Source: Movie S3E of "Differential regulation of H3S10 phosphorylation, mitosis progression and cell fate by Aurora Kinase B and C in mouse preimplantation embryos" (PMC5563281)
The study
The authors raise or lower Aurora kinase B or C (AurkB, AurkC) in part of the early mouse embryo by injecting mRNA or siRNA, and test what this does to cell division, the transcription factor Oct4 and cell fate.

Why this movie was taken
It belongs to a set comparing Oct4 in the nucleus across treatments; this one should be the AurkC knock-down (siAurkC). One blastomere was injected at the late 2-cell stage, and its daughters were filmed at the 4-cell stage. H2B-mCherry (red) labels nuclei of injected cells. Oct4-paGFP (green) is Oct4 fused to a GFP that fluoresces only after activation with a 405 nm laser, aimed at the nucleus before filming. Grey shows the embryo in transmitted light. Single panel, confocal; z-series (2 µm sections) every 10 min. The printed clock runs from 0.274 to 230.270 min. Scale bar 20 µm.

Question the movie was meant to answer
How does the nuclear Oct4-paGFP signal behave over about 4 h when AurkC is lowered?

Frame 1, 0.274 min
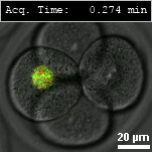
This is a 4-cell mouse embryo, its four rounded, uncompacted blastomeres packed inside the zona pellucida. Each blastomere is still developmentally flexible. Oct4, a transcription factor that supports pluripotency, enters the nucleus, binds DNA transiently and can leave again; earlier photoactivation work linked slower Oct4 kinetics at this stage to a greater contribution to the inner cell mass. Aurora kinases B and C serve mainly in chromosome segregation, but AurkB can also phosphorylate Oct4 in stem cells and weaken its DNA binding. The experiment asks whether lowering AurkC, the presumed treatment here, changes how Oct4 is held in the nucleus. Because only the Oct4-paGFP activated at the start fluoresces, the movie follows one marked pool: loss would mean export, degradation or bleaching, while newly made fusion protein stays dark.

Now one blastomere is in interphase, with a single round nucleus about 14 µm across and no condensed chromosomes. H2B-mCherry identifies it as descended from the injected cell, and Oct4-paGFP fills the same nucleus, with almost none in the cytoplasm, as expected just after activation there. The other blastomeres show no clear nuclear signal; the injected sister's nucleus probably lies outside this plane. The knock-down itself cannot be seen.

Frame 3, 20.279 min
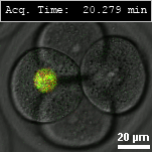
The interphase nucleus is still holding most of its marked Oct4: after 20 min Oct4-paGFP fills it at about the starting brightness, with no clear loss by eye. In other work, single Oct4 molecules stay on DNA for only seconds, so this pool has probably bound and released many times by now. Its persistence therefore reflects retention by the whole nucleus, through rebinding and through import offsetting export, rather than molecules fixed in place.

The cytoplasm stays almost dark, but that is weak evidence against export. The blastomere is about 44 µm across, so its cytoplasm has roughly 30 times the nuclear volume and would dilute a small leak below the noise.

H2B-mCherry remains spread through a round nucleus, so the cell is not approaching mitosis. The slightly wider outline could be interphase growth or a small shift in focal plane. Twenty minutes is too short to judge any effect of lowering AurkC.

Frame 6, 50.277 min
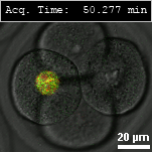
The nucleus has begun to lose its marked Oct4. By 50 min mean Oct4-paGFP in the nucleus is down to about three quarters of its start, most of the fall coming after 20 min, while H2B-mCherry is unchanged. Because Oct4 falls relative to histone in the same nucleus, a focus change alone is an unlikely cause. The visible pool is probably shrinking through slow net export, degradation or bleaching at each z-series. The ratio does not separate these: injected H2B mRNA may still be making fluorescent histone, whereas the activated Oct4 cannot be replenished. The cytoplasm has not visibly gained signal, but dilution would hide a leak this small.

Nuclear organisation is showing. A rounded patch about 3 to 4 µm wide near the nuclear edge, discernible since about 20 min, is poor in Oct4. It may be a nucleolus or nucleolar precursor body, which would offer little DNA to bind, although H2B-mCherry is hardly reduced there. Between this patch and the nuclear centre lies a compact H2B-rich spot about 3 µm wide, possibly heterochromatin, where Oct4 is not depleted.

The nucleus stays round and about 14 µm wide, still in interphase, so envelope breakdown does not explain the loss.

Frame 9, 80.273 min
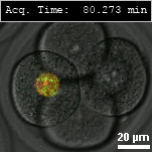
The nucleus keeps losing its marked Oct4 slowly while still retaining a large share: by 80 min mean nuclear Oct4-paGFP is about 60% of its start, down from about 75% at 50 min, while H2B-mCherry is unchanged. A steady fall over tens of minutes, far slower than the roughly 10 s for which Oct4 stays on specific sites in other work (PMC6375704), fits a pool that rebinds often and is slowly drained, degraded or bleached. The cytoplasm still shows no gain, so the movie cannot say which.

The nucleus also appears to have turned. The Oct4-poor patch stays recognisable at every time point and moves along the nuclear edge, and the H2B-rich spot moves with it. The patterns of both markers at 50 min match those at 80 min only if the nucleus has rotated in this plane by roughly 60 to 70 degrees. A second, smaller Oct4-poor patch lies on the other side of the spot. H2B-mCherry dips modestly in the first patch, most clearly at 70 min, as a nucleolus or nucleolar precursor body should make it do, so that reading gains some support.

The nucleus remains round and in interphase. Without a control, AurkC's role cannot be judged.

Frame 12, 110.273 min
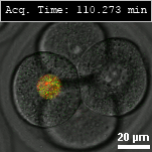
The nucleus is still retaining much of its marked Oct4 after 110 min, and the loss over this half hour is small. Mean nuclear Oct4-paGFP has slipped from about 62% to 55% of its start, in small steps all in the same direction, so the decline is real though too slight to claim a change in rate. Gradual decline with continued retention still fits rebinding and reimport opposing a slow leak, with bleaching or degradation also possible. The cytoplasm shows no convincing gain.

The H2B-rich spot, about 3 µm wide and recognisable since about 50 min, now stands out more strongly; it dipped at 100 min, probably through a small change of plane. Its persistence favours compact heterochromatin over noise. The Oct4-poor patch beside it, near the nuclear edge, can still be followed, though it is shallower at 110 min. Patch and spot have together swung part of the way back from their positions at 80 min, by about 30 degrees, so the turning of the nucleus looks like a back-and-forth movement, not a steady spin.

The nucleus remains round and about 15 µm wide, without condensed chromosomes, so the cell is still in interphase.

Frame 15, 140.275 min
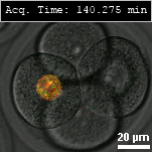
The nucleus is still slowly losing marked Oct4 relative to histone: mean Oct4-paGFP is a little under half its starting level, against about 55% at 110 min, with no abrupt step, and the cytoplasm shows no gain. My earlier list of causes left out dilution. The nucleus has widened from about 14 to 16 µm, and if that is true interphase growth, its volume has risen by about half, lowering Oct4 concentration without any molecule leaving. H2B would be diluted too, unless new synthesis is replacing it.

The H2B-rich spot persists at nearly the same place through 140 min, and from 120 min Oct4 is clearly enriched there as well. This is surprising if the spot is silent heterochromatin; it may simply hold much DNA. The rounded patch near the nuclear edge and a second one on the other side of the spot are both dim for both markers from 120 min onward, as nucleoli or nucleolar precursor bodies would be.

In the neighbouring blastomere, a pale rounded area free of granules is probably its interphase nucleus. It lacks H2B-mCherry, consistent with uninjected descent. By contrast, the deeper blastomere beneath the filmed one shows a faint, blurred H2B-mCherry haze without Oct4-paGFP. It is probably the injected sister, out of focus, whose Oct4 was never activated.

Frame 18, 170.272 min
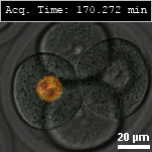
The nucleus is still losing marked Oct4 relative to histone: mean Oct4-paGFP is just under 40% of its start, down from about 46% at 140 min, and the cytoplasm shows no clear gain. The nucleus has stayed about 16 µm wide, so dilution by growth probably adds little to this latest decline. That leaves net export, degradation or bleaching, with continued histone synthesis possibly exaggerating the change in ratio.

Nuclear organisation is now easier to read. Two rounded patches, each about 4 µm wide and dim for both markers, persist from 150 to 170 min on either side of the H2B-rich spot. This strengthens the reading that they are nucleoli or nucleolar precursor bodies. In other work, early mouse embryos gather pericentromeric heterochromatin around these bodies, and at the 4-cell stage compact chromocentres form while many small nucleoli give way to a few, about three, by late 4-cell (PMC3517311). The spot is probably such compact chromatin. Oct4 stays mildly enriched at the spot, less strongly than at 140 min.

The chromosomes remain uncondensed, so the cell is still in interphase.

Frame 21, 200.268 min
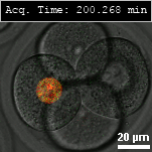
The nucleus continues its slow loss of marked Oct4. By 200 min Oct4-paGFP is slightly weaker against H2B-mCherry than at 170 min, with no abrupt drop. The step is barely larger than the variation between neighbouring time points, so it extends the long trend without showing a change in rate. A sizeable share is still nuclear after more than three hours. The width holds near 16 µm, again leaving little room for dilution by growth.

The H2B-rich spot and the dim patch on one side of it persist, so this compact chromatin and its probable nucleolar precursor body keep a stable arrangement. The patch on the other side has faded, so my reading of two such bodies is now less secure. In the neighbouring blastomere, the pale nucleus shows rounded internal structures, probably nucleolar precursors too, and is of similar width. Both cells therefore appear to remain in interphase, and nothing suggests that the injected cell is preparing to divide.

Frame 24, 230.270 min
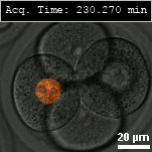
The nucleus ends the movie still slowly losing marked Oct4 while keeping a visible share of it: mean nuclear Oct4-paGFP is about 30% of its start, a half-time of about two hours, with no abrupt step. At a steady width near 16 µm, dilution by growth cannot explain the latest decline. Net export of still-fluorescent Oct4 is unlikely to be the whole cause. If the display is roughly linear, releasing all the lost signal into the cytoplasm should by now have raised its faint glow by about a third, yet that glow has drifted slightly down. Degradation and bleaching remain unseparated, and continued histone synthesis may exaggerate the falling ratio. In the presumed control embryo of the same series, one nucleus kept about 65% over the same time, which makes bleaching alone a weaker explanation here if the settings matched. One embryo of each kind cannot show that lowering AurkC is responsible.

The H2B-rich spot persists. The dim patch that was clear on one side of it at 200 min is still there, and on the other side a rounded one about 3 to 4 µm wide is evident again. Two probable nucleoli or nucleolar precursor bodies, one moving in and out of the plane, therefore seem plausible. In the neighbouring blastomere, similar rounded bodies are clearer within its pale nucleus. Neither cell shows signs of entering mitosis.

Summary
In this 4-cell embryo, the movie follows a pool of Oct4-paGFP marked once in the nucleus of one injected blastomere. Oct4 binds specific DNA sites for about 10 s in other work (PMC6375704), so nuclear retention over hours reflects repeated binding and the balance of import and export, while new fusion protein stays dark. Signal filled the nucleus at 0.274 min and changed little by 20 min. Its mean then fell gradually, to about 75% of the start at 50 min, 55% at 110, 38% at 170 and 30% at 230 min, a half-time of about two hours. The cytoplasm did not gain signal and drifted slightly down, so export of still-fluorescent Oct4 is unlikely to explain the whole loss. Degradation, bleaching and, early on, dilution by nuclear widening could all contribute. The nucleus widened from about 13 or 14 to 16 µm, mostly by 140 min, and stayed in interphase, so envelope breakdown did not cause the loss. From about 50 min an H2B-rich spot marked probable compact chromatin beside Oct4-poor patches, probably nucleoli or nucleolar precursor bodies. Spot and patch turned together by about 60 to 70 degrees between 50 and 80 min, then swung partly back. A faint, growing H2B-mCherry haze in the deeper blastomere is probably the injected sister.

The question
The movie answers partly. In this one nucleus, presumed to lack much AurkC, the Oct4-paGFP signal falls slowly over about 4 h without an abrupt step, to roughly 30% of its start. The frames at 0.274, 50, 110, 170 and 230 min show this as Oct4 weakening against H2B-mCherry. The authors list this series as Oct4-paGFP degradation, but the movie itself cannot separate degradation from bleaching. In the presumed control movie (S3A by file order), with the same clock schedule and a similar starting display level, one nucleus kept about 65%. The presumed siAurkB and AurkC-overexpression nuclei kept about 66% and 71%, and the presumed AurkB-overexpression nucleus about 31%. The faster loss here therefore fits an effect of lowering AurkC, provided imaging settings matched, but it rests on one embryo per treatment, treatments inferred from file order and no confirmation of the knock-down. An answer needs background-corrected decay curves from many siAurkC and control nuclei, activated and imaged identically.

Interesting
First, the loss without cytoplasmic gain. If all the lost Oct4-paGFP had been exported intact, the cytoplasmic glow should have risen by about a third; it fell slightly. This points to degradation or bleaching over simple export. I am moderately sure, because display scaling is unknown. Imaging a non-degraded nuclear paGFP under the same settings, with and without a proteasome inhibitor, would test it.

Second, an H2B-rich spot lies beside patches poor in Oct4 and, later, in H2B, clearest at 170 min, and Oct4 is mildly enriched at the spot from about 120 min. It may be pericentromeric chromatin beside nucleoli or nucleolar precursor bodies; at the 4-cell stage compact chromocentres form and nucleoli become few (PMC3517311). I am fairly sure of the patches, less of the chromatin. Staining for nucleophosmin, with FISH for major satellite DNA, would test it. The turning of this pattern by about 60 to 70 degrees suggests that the interphase nucleus rotates; tracking it through the z-series would exclude a change of plane.

Third, the nucleus widens by 2 to 3 µm, mostly before 140 min, and H2B-mCherry becomes about 15 to 20% brighter, mostly after 130 min. Growth with continued histone synthesis could explain both; a focus shift could mimic the widening. Volume and total signal through the full z-series, and blocking translation, would test this and show whether H2B is a fair reference for Oct4.

